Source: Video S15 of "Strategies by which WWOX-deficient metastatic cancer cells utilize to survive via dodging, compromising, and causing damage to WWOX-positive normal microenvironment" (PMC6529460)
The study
The authors seed two cell populations on either side of a culture-insert, remove the insert to leave a cell-free gap of about 500 µm (500 ± 50 µm), and film by time-lapse microscopy how cells differing in WWOX status migrate when they face each other.

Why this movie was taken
To test the effect of WWOX in one cell line. Both sides are human breast cancer MDA-MB-231 cells, which are WWOX-negative. Left: cells treated for 5 days with the methylation inhibitor 5-aza-2'-deoxycytidine (5-aza, 5 µM), intended to restore WWOX expression. Right: untreated parental cells. Single greyscale transmitted-light view, no fluorescent marker. The green, yellow and blue triangles were added by the authors to point out individual cells; they are not a signal. The frame interval is not stated for this movie (10 min in several others of the paper), and no clock or scale bar is visible in the frames supplied.

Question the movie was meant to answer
How do the cells on each side move, in the gap and relative to the opposite population, over time?

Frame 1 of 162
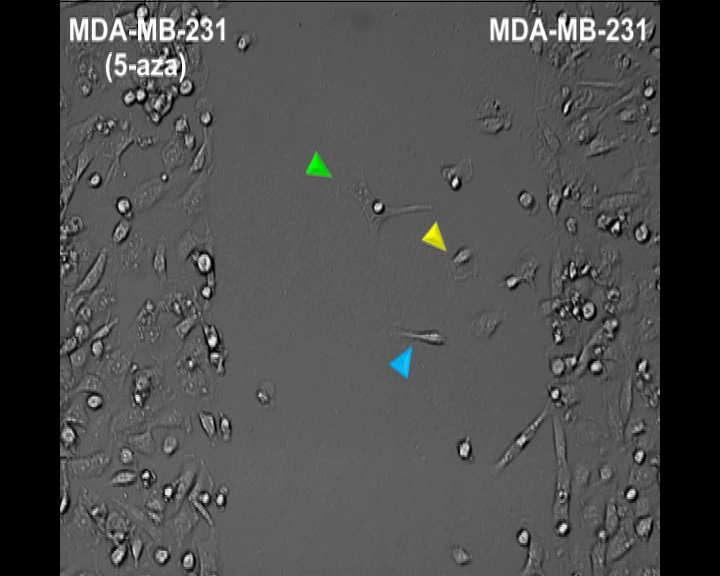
MDA-MB-231 cells are mesenchymal-like breast cancer cells that adhere weakly to one another and usually migrate singly: actin polymerisation pushes a lamellipodium forward, integrins grip the substrate, and actomyosin contraction pulls in the rear. Here two populations of this line face each other across a cell-free gap. The left cells had 5-aza, which blocks DNA methyltransferases and is intended to lift silencing of WWOX. It also derepresses many other genes and can be toxic, so a difference between the sides would not by itself prove a WWOX effect. The test is whether treatment changes how cells enter the gap and respond to the opposing population.

The gap is still largely open, but already asymmetric. The treated cells keep a fairly straight margin, with only a couple of small rounded cells beyond it, whereas about ten separate cells lie in the gap on the parental side, probably early migrants, though some may have been displaced when the insert was removed. The marked cells look motile: the upper one is spread with a long process toward the parental side, possibly a trailing tail; the middle one has a thin lamella; the lower one is spindle-shaped. Rounded cells on both sides could be dividing, dying or loosely attached. Direction of travel cannot yet be judged.

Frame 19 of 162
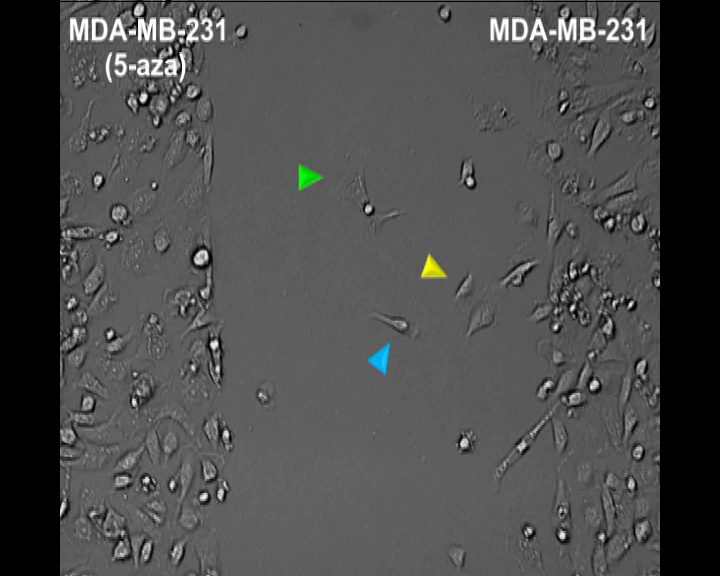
The lead cells in the gap are crawling toward the treated population one at a time, with front and rear out of step. The lower marked cell pushes its thin front toward the treated side and stretches while its rear stays anchored. Late in the interval the rear pulls in and the cell shortens, probably as adhesions give way under actomyosin tension. The upper marked cell follows the same cycle more slowly: its body creeps toward the treated side while the long process holds, then the process shortens. This supports the earlier reading of a trailing tail. The middle cell instead moves along the gap, in the direction its lamella pointed, rounding up briefly and then respreading beside a parental neighbour, so not every cell heads across.

Nearby, a rounded parental-side cell flattens onto the substrate. Treated cells also change shape and shift, yet their margin barely advances, so they are motile but not invading. That could reflect WWOX, other 5-aza effects, or simply timing. One bright rounded cell in the gap keeps putting out and withdrawing small knobs, probably blebs. Blebbing can precede death, but MDA-MB-231 cells can also bleb for hours without dying when stimulated (PMC9016622).

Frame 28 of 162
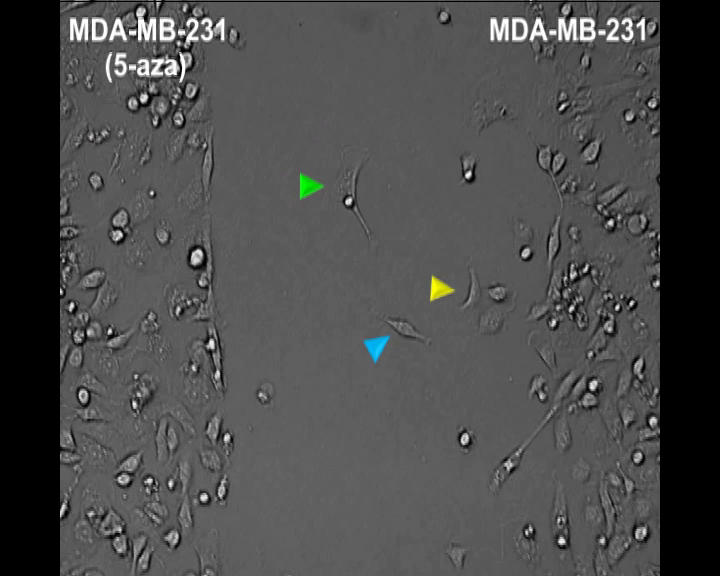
The lead cells are re-aiming rather than pressing straight across. The upper marked cell loses its branch toward the parental side, keeps a single thin tail, and spreads a broad thin lamella along the gap, while its body still shifts slightly toward the treated side. Probably Rac-driven actin growth now dominates at the new front while contraction clears the old protrusion. The lower marked cell becomes a two-ended spindle and stalls, its tip on the treated side drawing back a little. The middle one bends into a crescent that bulges toward the parental side. No marked cell has touched treated cells, so repulsion by them cannot explain these turns; ordinary polarity switching could. The middle cell, however, lies right beside parental neighbours, so contact among parental cells may shape its turn.

Recruitment from the parental edge continues: the long cell lower down moves its body into the gap behind an extended leading end, leaving a thin tail anchored. Near that edge, a rounded cell is replaced by an adjacent pair, possibly a division. The blebbing cell becomes smoother, so its blebs are reversible and early death looks less likely. The treated margin still barely advances.

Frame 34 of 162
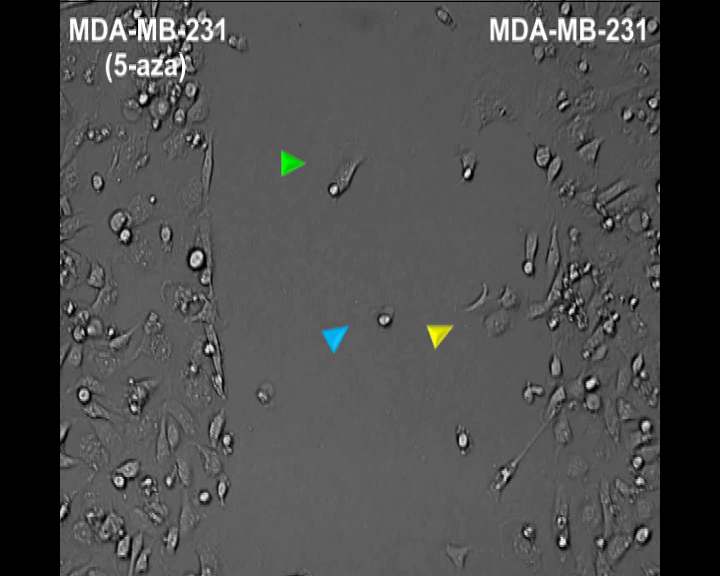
The lead cells are now in the contraction half of their crawling cycle, pulling in old protrusions faster than they build new ones. The upper marked cell retracts its tail to a stub, then loses it, and much of its broad lamella collapses too. It ends up compact and slightly nearer the treated side, with the bright round knob it has carried since the first frame now at that end. A knob that lasts this long is more likely an attached body than a passing bleb. RhoA-driven actomyosin tension probably releases the old adhesions.

The lower marked cell stays a spindle for most of the interval, then abruptly becomes a small bright sphere with a faint thin skirt, close to where its treated-side end lay. Rear release and recoil toward that end would fit; mitotic rounding or detachment remain possible, and respreading or two daughters would tell them apart. The middle cell keeps its crescent but tilts, extending a thin tip toward the treated side.

Near the parental edge, one cell of the adjacent pair becomes more spindle-shaped, compatible with respreading after division. The treated margin holds, and the marked cells still have not touched it.

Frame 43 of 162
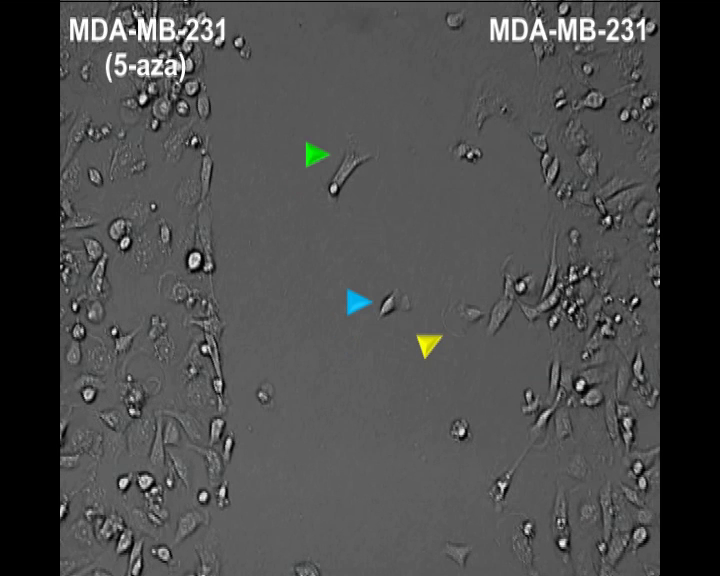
The lead cells have swung back to protrusion, rebuilding fronts after the contraction seen earlier. The lower marked cell loosens from a sphere to an oval, then a short spindle with a thin pale sheet on its parental side. Its respreading makes death or lasting detachment unlikely. Recoil still fits, but the sheet could be its own lamella or a flattened daughter, so division is not excluded.

The middle cell turns most clearly: its crescent opens into a long tip aimed at the treated side, then the body shortens behind a broad thin lamella spreading that way, probably Rac/Arp2/3-driven actin growth. The upper cell regrows a forked lamella at the end away from its bright knob, lengthening with little net travel. The knob persists, which argues against a transient bleb.

Behind them, parental cells elongate and meet in a loose, chain-like group. Treated cells keep reshaping without advancing their margin, and no marked cell has reached them.

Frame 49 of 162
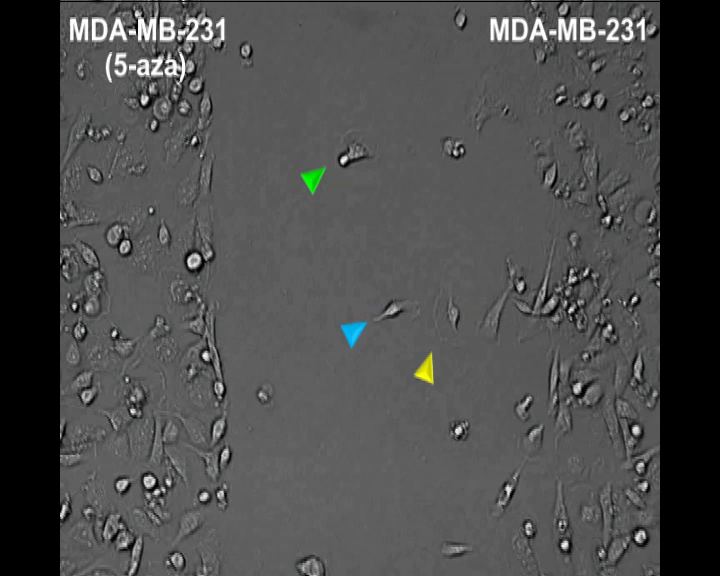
The lead cells no longer share a direction, as expected of cells that set their polarity individually. The lower marked cell respreads from an oval into a spindle, its pale sheet reaching further toward the parental side while a thin process trails toward the treated side. The sheet therefore looks like its own lamella, which weakens the daughter-cell reading, and the cell has probably reversed after rounding. The middle cell, now behind it, shifts its body toward the treated side behind a broad lamella. Their fronts now approach without visible contact, so a collision response cannot yet be judged.

The upper cell stays stretched, then abruptly pulls its knob-bearing end toward the lamella along the gap. This identifies that end as the rear, released under probable actomyosin tension.

The long lower parental cell draws in its tail. Deeper on that side, a cell rounds and two rounded cells take its place, probably a division. The treated margin remains in place.

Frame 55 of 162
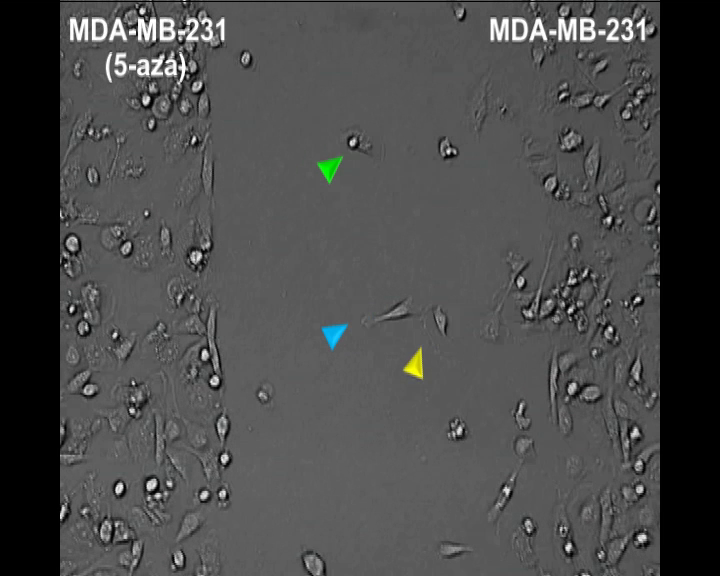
The lower marked cell has switched its active end again, so my reading of a reversal toward the parental side holds only briefly. Its pale parental-side sheet shrinks to short branches, and the process toward the treated side lengthens and ends in a small spread tip, probably a new actin-driven front. Meanwhile the middle cell keeps advancing from behind, until the cells' faint edges nearly meet or touch. Contact repulsion, in which touching fronts collapse and cells repolarise away, could explain the switch, but contact is unclear and spontaneous polarity switching remains possible.

The upper cell pulls its knob-bearing rear further along the gap and becomes compact, continuing its contraction phase. Near the parental edge, one cell of the chain-like group thins its body and spreads a broad foot into the gap.

A rounded treated cell at the margin turns knobbly, as does a cell within the parental population. Dying cells bleb like this, and dividing cells can too, so this cannot be pinned on 5-aza toxicity. The treated margin still holds.

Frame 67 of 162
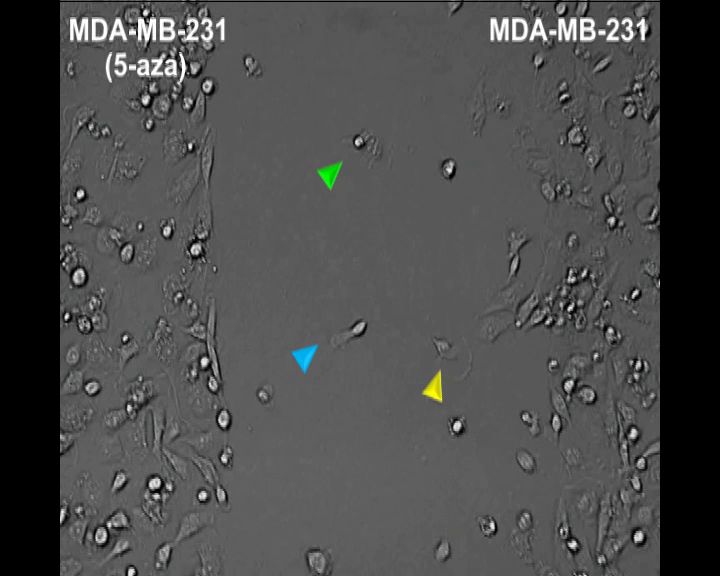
The two closest lead cells have parted, each contracting near its neighbour and keeping its front on the far side. The lower marked cell first pulls in its parental-side branches, and its body snaps into a bright round mass while a thin lamella stays spread toward the treated side. It then elongates behind that lamella and moves forward. This resembles its earlier rounding, and the retained front favours fast actomyosin rear retraction over mitosis. The middle cell loses its near edge, shrinks, and spreads a broad crescent lamella toward the parental side, reversing its advance. The paired reversal strengthens contact repulsion as an explanation, probably local RhoA-driven contraction with Rac activity at the free edges, but contact was never clear.

The upper cell spreads and ruffles its lamella with little travel. At the parental edge, the broad-footed cell pushes further into the gap, while a spindle below it rounds up. The knobbly treated cell now has small fragments scattering around it, which favours death. The knobbly parental cell rounds but keeps several knobs without shedding fragments, so its fate stays open. The treated margin holds.

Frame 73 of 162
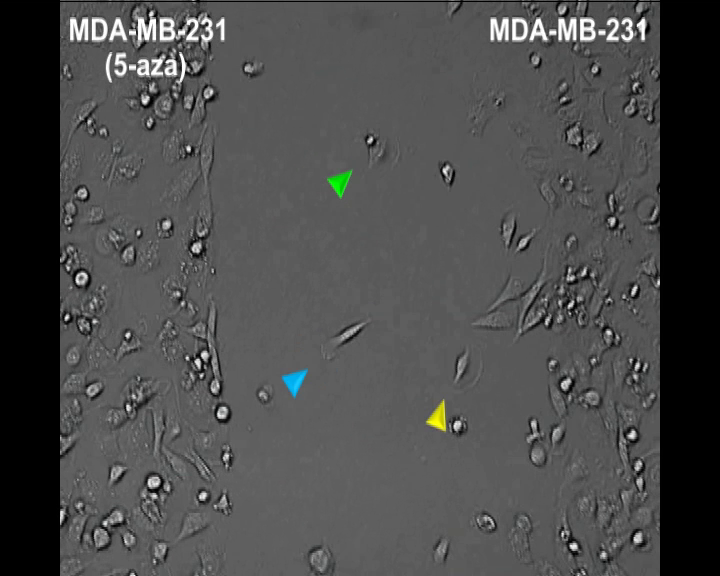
The two cells that parted are now carrying out their new polarity, each pulling its body after its established front, so the gap between them widens. The lower marked cell loosens from its compact mass into one slender spindle with a thin tail. Its front then pushes further toward the treated side, ending in a small spread lamella. No second daughter appears, which strengthens rear retraction over mitosis. The middle cell's body moves toward the parental side behind its crescent lamella and lengthens across its direction of travel, a broad-front form of crawling. Their persistence fits repolarisation after contact, but spontaneous switching would also persist once set.

The upper cell spreads its lamella toward the parental side and its knob-bearing rear follows, losing a little ground. At the parental edge, two joined cells separate into neighbouring spindles, and the broad-footed cell narrows its foot to a pointed leading end, reaching only slightly further. Treated cells change shape, but their margin still holds.

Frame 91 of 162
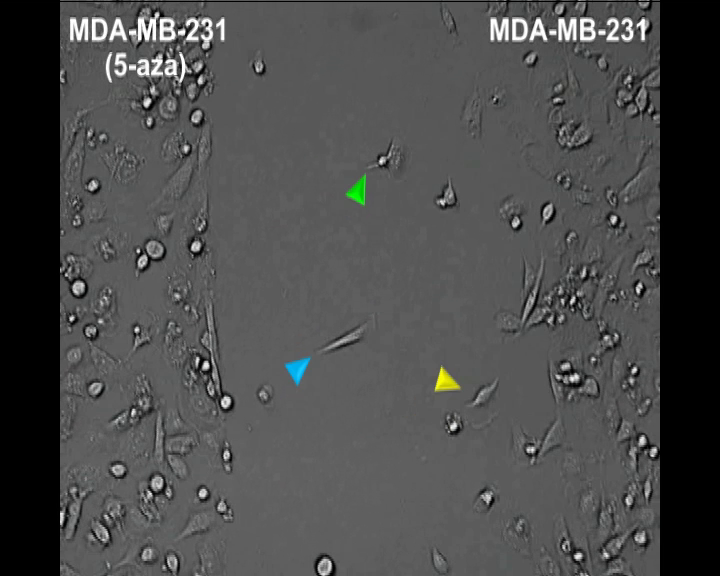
The lower and upper marked cells now point their active ends toward the parental side, and the middle one goes on moving away too, so crossing has given way to retreat or stalling. The lower cell makes its closest approach here, about a third of the gap width from the treated margin, then loses its small lamella on that side and stalls as a thin spindle. A lamella opens at its former tail and the body broadens behind it, leaving a tapered rear. Probably Rac-driven actin growth has switched ends. This happens with no visible neighbour touching it, so contact repulsion is not needed for its reversals. Spontaneous switching fits, as would a diffusible cue from the treated cells, but three cells cannot separate these.

The middle cell still shifts toward the parental side while its body draws into a spindle. Its crescent lamella stays spread and swings round until it faces along the gap, so the front is steering rather than collapsing. The upper cell drags its knob-bearing rear toward the parental side behind a spread lamella.

At the parental edge, the broad-footed cell quickly withdraws its pointed end and later respreads close to its group, and a nearby spindle rounds up. The treated margin still holds.

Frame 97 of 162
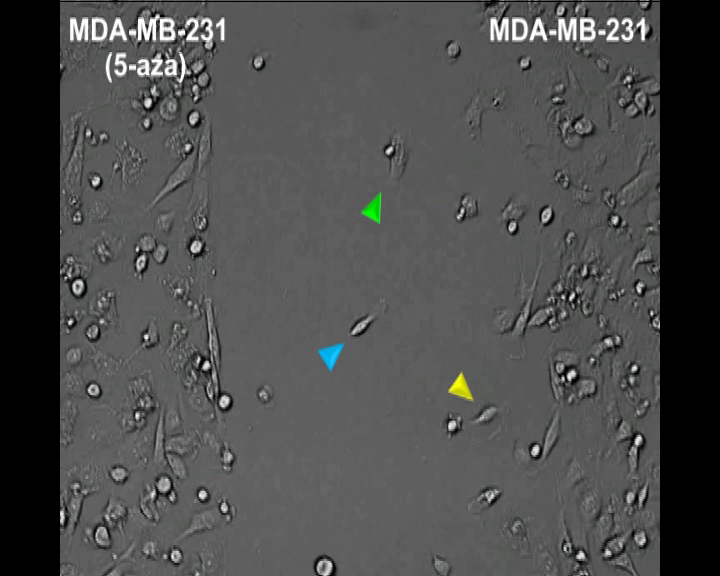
The lower marked cell completes the reversal begun earlier. Its tapered rear on the treated side stays anchored for most of the interval, then quickly pulls in, leaving a compact spindle behind a small front toward the parental side. The slow hold and fast release fit actomyosin tension building until the old adhesions give way. The upper cell also loses its thin process toward the treated side, then stretches its lamella along the gap, so it turns rather than retreating further. The middle cell moves about a body length along the gap behind its crescent lamella, then withdraws its trailing pointed tip and shortens to an oval, so it is following the front it had swung round.

Above the parental cell group, a loose cell spreads and shifts back toward its own population, while another travelling along the gap rounds up. Within the treated population, a large rounded cell is replaced by an adjacent pair, probably a division, suggesting that 5-aza has not stopped all proliferation. A treated cell behind the margin lengthens, yet the margin still holds, so shape change there still does not become invasion.

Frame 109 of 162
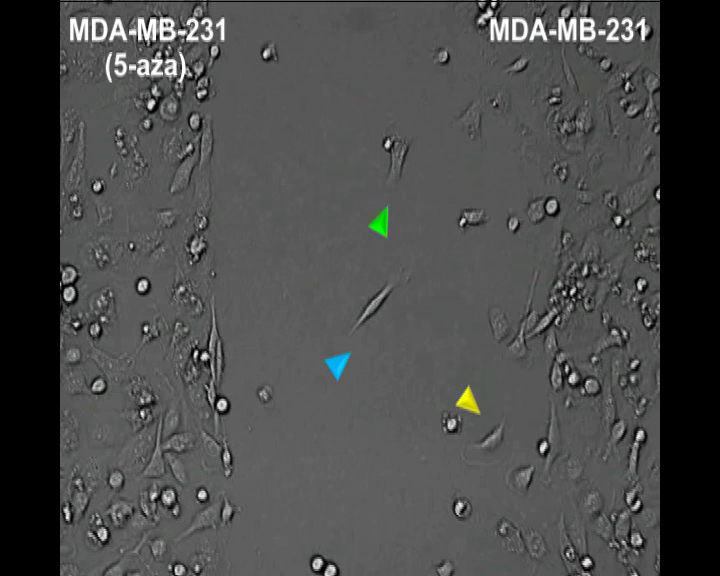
The lower cell keeps moving away from the treated margin, so its earlier reversal now looks like sustained polarity, while the middle cell is already turning again. The "lower" cell, now the lead cell nearest the treated side, stretches from a compact spindle into a long one as its small front extends along the gap and toward the parental side. Its body follows while a thin rear stays attached, the adhesion-limited half of its crawling cycle. The "middle" cell slides along the gap with its faint crescent edge ahead of it. That edge gradually swings until it curves round toward the treated side, a slow steering of one active front rather than a switch of ends. The upper cell remains stretched along the gap with little travel.

At the parental edge, an oval cell separates from the chain-like group, consistent with weak cell–cell adhesion. A large rounded cell in the gap quickly becomes a pair, probably a division. A treated cell behind the margin pulls in its tail late and a rounded one turns knobbly, but the margin holds.

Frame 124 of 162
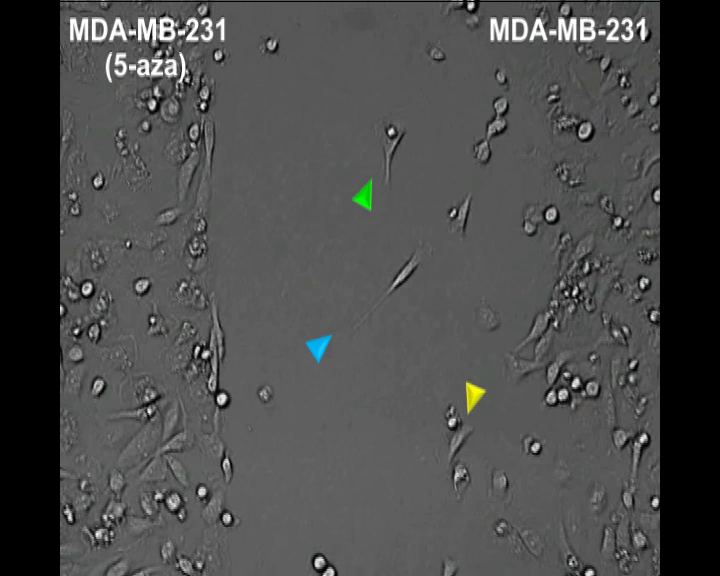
The lead cells are diverging again. The lower marked cell keeps its polarity: its body climbs steadily toward the parental side behind a faint, frayed front, while the rear stays anchored and is drawn into a long, thin tail. Its front probably grows faster than old adhesions release. The middle cell shortens, then respreads as a spindle and shifts back toward the treated side behind its crescent lamella, which has now swung fully that way. It settles between the blebbing rounded cell and another cell. It had been close beside the blebbing cell for some time, but no contact is visible as it turns, so contact could contribute without being required.

The upper cell thins its former lamella into a tail and spreads a fork at its knob-bearing end, which moves slightly forward. That end therefore no longer looks like a fixed rear.

Near the upper edge, thinly spread cells already in the gap draw up into a linked chain, and one of them rounds and gives way to two, probably a division. An oval cell flattens in the gap. Two bright rounded cells appear beside the parental group, possibly a second division. The treated margin still holds despite shape changes behind it.

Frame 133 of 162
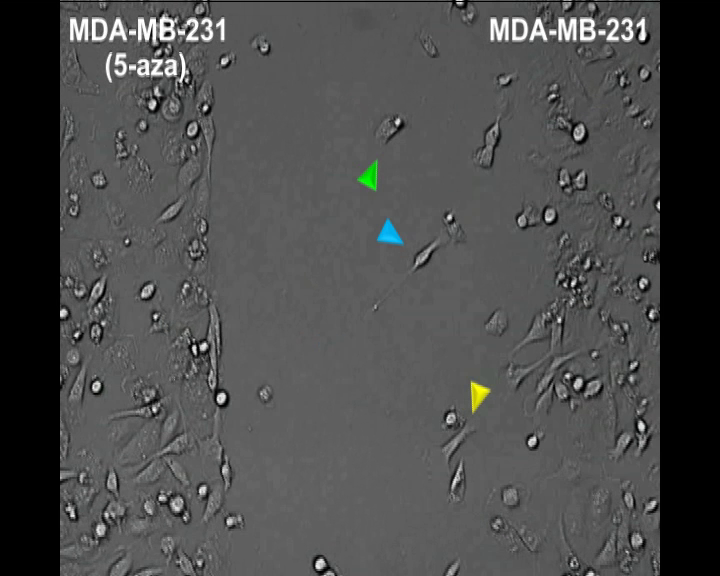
The "lower" lead cell is now running into a neighbour from its own population while its tail begins to let go. Its body keeps climbing toward the parental side, and its frayed front narrows to a thin process. The small knob-bearing cell ahead first contracts, then respreads, and by the end the two edges appear to meet. The front has not collapsed or turned, so contact repulsion is not yet evident. The thin tail holds before its tip draws in late, ending in a small bead, probably as old adhesions yield.

The upper cell abruptly pulls its long tail into a compact body at its knob-bearing end, confirming the polarity switch suggested earlier. It is now the marked cell nearest the treated margin. The middle cell reshapes beside its neighbours with little travel.

Within the parental population, a cell rounds and is replaced by a pair, probably a division, and some rounded cells in the chain-like group appear to respread as spindles. The treated margin holds.

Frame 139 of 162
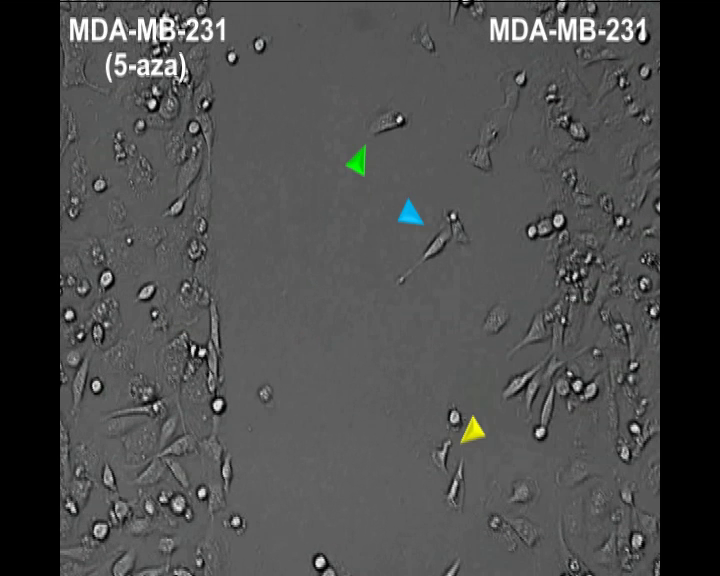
The "lower" lead cell reels in its tail while staying against its parental-side neighbour. Its beaded tail tip draws in until the tail is about half its former length, its body moves up behind, and its front stays spread against the knob-bearing cell, which barely moves. Tension is probably releasing old rear adhesions while the front keeps its grip. A persistent front argues against prompt contact repulsion here, though repulsion can be delayed, and this meeting says nothing about contact with treated cells.

The middle cell withdraws its parental-side process late and shifts toward the treated side as a compact, bent cell. The upper cell holds its place and respreads into a half-moon, resuming protrusion after contraction.

In the chain-like group, a splayed foot is pulled in and its cell becomes a spindle, while another stretches into the gap until its tip meets a rounded cell. Above the group, a flat parental cell draws up between two rounded ones, possibly for mitosis. One small blebbing treated cell has come off the margin a short way into the gap, but the rest of the margin holds, and a cell behind it rounds up.

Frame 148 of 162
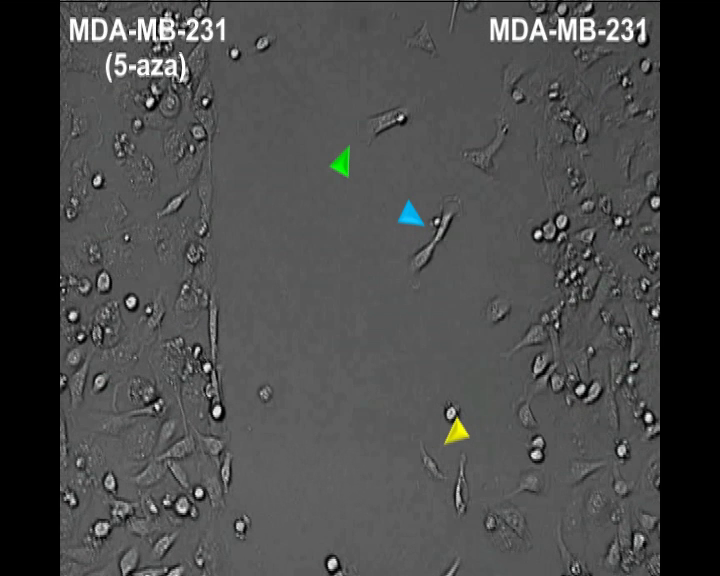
The touching lead cells now polarise away from each other, the delayed response expected of contact inhibition of locomotion. The "lower" cell first finishes pulling in its old tail, then opens a rounded lamella at that end, toward the treated side. The knob-bearing neighbour narrows against it, then extends and spreads a lamella at its far end. The pair ends in line, apparently still joined by a thin neck. Contact probably suppresses Rac and protrusion where they meet, freeing actin growth at the outer ends. The turn takes the lower cell toward the treated side, away from a cell of its own population. Such repulsion is not universal: fibrosarcoma cells colliding with their own kind kept going (PMC6589087).

The upper cell broadens its front toward the treated margin. The middle cell straightens into a spindle and shifts slightly that way.

In the chain-like group, spindles abruptly shorten or round up, and one spread cell lies free in the gap. The spindle whose tip had reached a rounded cell pulls up against it, so two bright rounded cells now sit together, more likely by this shortening than by division. The treated margin holds, apart from the small blebbing cell lying just beyond it.

